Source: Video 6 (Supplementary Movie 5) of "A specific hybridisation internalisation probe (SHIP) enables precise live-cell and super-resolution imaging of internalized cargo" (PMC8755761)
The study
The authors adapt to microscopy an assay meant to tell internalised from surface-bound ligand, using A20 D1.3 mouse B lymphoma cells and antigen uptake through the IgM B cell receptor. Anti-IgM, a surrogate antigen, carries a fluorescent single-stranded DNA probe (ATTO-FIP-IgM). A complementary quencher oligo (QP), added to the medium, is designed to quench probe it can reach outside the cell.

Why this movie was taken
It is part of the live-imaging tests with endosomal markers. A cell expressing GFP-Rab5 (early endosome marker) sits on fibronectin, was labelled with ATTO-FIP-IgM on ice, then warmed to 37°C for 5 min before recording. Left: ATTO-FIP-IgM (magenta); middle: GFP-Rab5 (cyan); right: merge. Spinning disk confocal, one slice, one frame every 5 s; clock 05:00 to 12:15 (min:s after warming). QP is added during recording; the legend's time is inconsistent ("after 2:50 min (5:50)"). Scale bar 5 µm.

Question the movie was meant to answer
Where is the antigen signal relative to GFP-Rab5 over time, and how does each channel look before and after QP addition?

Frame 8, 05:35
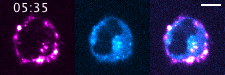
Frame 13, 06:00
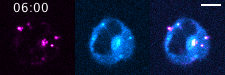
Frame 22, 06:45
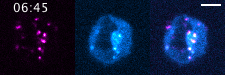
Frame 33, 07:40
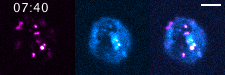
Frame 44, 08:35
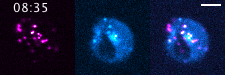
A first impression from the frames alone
The Rab5 hub moves toward the surviving edge cluster while the nucleus stops lying between them. Seen: early on, the large nuclear shadow lies between the edge cluster and the Rab5 hub. From about 07:40 the shadow withdraws to the lower part of the cell, and the hub lies closer to the cluster. By eye against the scale bar, the in-plane hub-to-cluster distance falls from about 7 µm (05:35, 07:40) to about 5 µm (08:35-09:30), then stays near 5-6 µm. The cluster barely changes place, so simple in-plane rotation of the whole cell does not fit. The notes attribute the nuclear change to a focal shift. That shift is real, but the section narrows only from about 12 to 10.6 µm, which for a 12 µm sphere means roughly 3 µm of z displacement, and it need not explain the whole rearrangement. Established: B cells can reorient centrosome and nucleus toward a site of concentrated receptor signalling. Inference: a persistent antigen cap on a cell given soluble anti-IgM might polarise the centrosome and its endosomes in a similar way. Rotation about an axis through the cluster, or drift through a tilted cell, could look the same.

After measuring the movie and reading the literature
Endosome hub nears patch as focus drifts
In the one B cell filmed here, the early-endosome cluster comes 2-3 µm closer to a lasting antigen patch but ends near the middle of the optical section, while that section probably slides off the nucleus, so turning towards antigen is neither shown nor fully excluded.

What is missing comes first: one plane, no centrosome marker, one cell. Three-dimensional distance cannot be measured, so the cause stays untested.

B cells meeting antigen on a surface turn centrosome, lysosomes and nuclear groove towards it. The first reader asked whether a patch of soluble anti-IgM might do the same.

The geometry is seen in this cell (1 of 1). The Rab5 hub lies 7.4 µm from the edge cluster at the start, 5.4 µm at frame 46 and 4.4 µm at the end, with a rebound to 5.9 µm between. The cluster keeps its place.

The nucleus does not simply move away. Its upper lobe fills in at frames 30-44; its lower lobe stays dark in nearly the same place until about frame 72 and then vanishes. The section narrows from 12.2 to 10.7 µm. Treated as spheres, cell and nucleus agree on a height change of about 2.3 µm by frame 46 and 3.2 µm at the end. A sliding focal plane is the simplest reading, but an inference: the nucleus is lobed, and its area halves within 20 s while the section hardly changes.

Is the hub aimed at the patch? Partly against my reading, the main step at frames 31-46 (1.74 µm) points at it, and by the last frames the nearest approach is also close to its direction. Yet from start to mid-film the best approach is at 105°, not 145°; the hub stops at mid-section; and its direction from the nucleus goes from anti-polarised, about 172°, to central, about 87°. Steps this large are ordinary: both comparison cells show 15-frame shifts with maxima of 2.06 and 1.62 µm.

In those two GFP-Rab5 cells, each with a rim patch opposite the hub and stable diameter, the approach is absent (0 of 2). They were recorded later after warming, so they are imperfect controls.

The reader was right that focus does not explain everything. At frames 8-18 the hub moves 1.3 µm with constant diameter as quencher arrives, and inner antigen turns about 70° against a nearly still rim.

The paper uses the movie only for colocalisation; Figs 1-5 do not show this cell, and Fig S4A could not be opened. Nearest known is PMC9592083, with completed alignment to droplet antigen in 3D.

I judge focal sliding plus ordinary hub movement likeliest (0.5), unguided turning or rolling next (0.37), and polarisation to the patch unlikely (0.1), for this cell only.

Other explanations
(1) Real turning of the nucleus-hub unit, or rolling of the cell, not guided by the patch. FOR: nucleus-to-hub direction goes -35°, about 0° (frame 17), about +60° (frame 55) with the cluster near 147°; inner antigen signal turns about 70° by frame 20 with the rim within 15°; the early part coincides with QP addition (signal falls at frames 12-13). Inner Rab5 signal in the two comparison cells turned only within about 30°, so the turn here is larger. AGAINST: lower lobe and its -75° edge hardly move. About 0.37.

(2) Polarisation to the patch. FOR: the frames 31-46 step points at the cluster; hub-nucleus direction goes from about 172° to about 87° from it; minutes timescale published. AGAINST: ends 'central' (45-135°) by the published class in 1 of 1 cell; hub never clearly passes mid-section; 0 of 2 other cells; shift size within ordinary wander; no centrosome marker; much of the cluster survives the quencher, so it may be internalised and not a surface cap (inference). About 0.1.

(3) Measurement error. AGAINST: visible by eye, peak and centroid estimators agree. Below 0.03.

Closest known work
PMC9592083 (opened at the relevant passages), nearest: B cells on antigen-coated droplets in 3D; centrosome, Golgi and lysosomes move to the contact, the nucleus rotates until its indentation faces it (<45° after about 8 min), then moves rearward. Same: minutes timescale, nucleus-organelle unit. Differs: droplet-bound antigen, volumes, markers, control droplets, completed alignment.

PMC8863768 (opened at the relevant passages): nuclear groove and MTOC reorient to beads or coated glass; gives the 0-45°, 45-135°, 135-180° classes. Differs: immobilised antigen; this cell ends 'central'.

PMC4802043 (abstract only): centrosomal actin tethers centrosome to nucleus; mechanism only.

Left as new: only an untested suggestion from one cell that a residual soluble-antigen patch might orient the hub. None found in 8 searches, which covered titles and abstracts only.

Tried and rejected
Peak and weighted-centroid hub estimators: same fall. First masks failed on frames 9, 10, 12 and 61-63 and were replaced. Annulus rotation is unreliable after about frame 63 as spots leave the plane. A toy model of a static, randomly tilted hub gave a fall of at least 2 µm in 11% and at least 1.5 µm in 17% of orientations: focus alone would seldom do it, which counts against a pure-focus account, though the geometry is assumed. My first reading that the hub is nowhere aimed at the cluster was dropped: the frames 31-46 step is aimed at it. LysoTracker, dual-label and 3D-antigen movies cannot test hub against nucleus; in the LysoTracker movie the main lysosome group lies beside a lasting cap, which shows placement only.

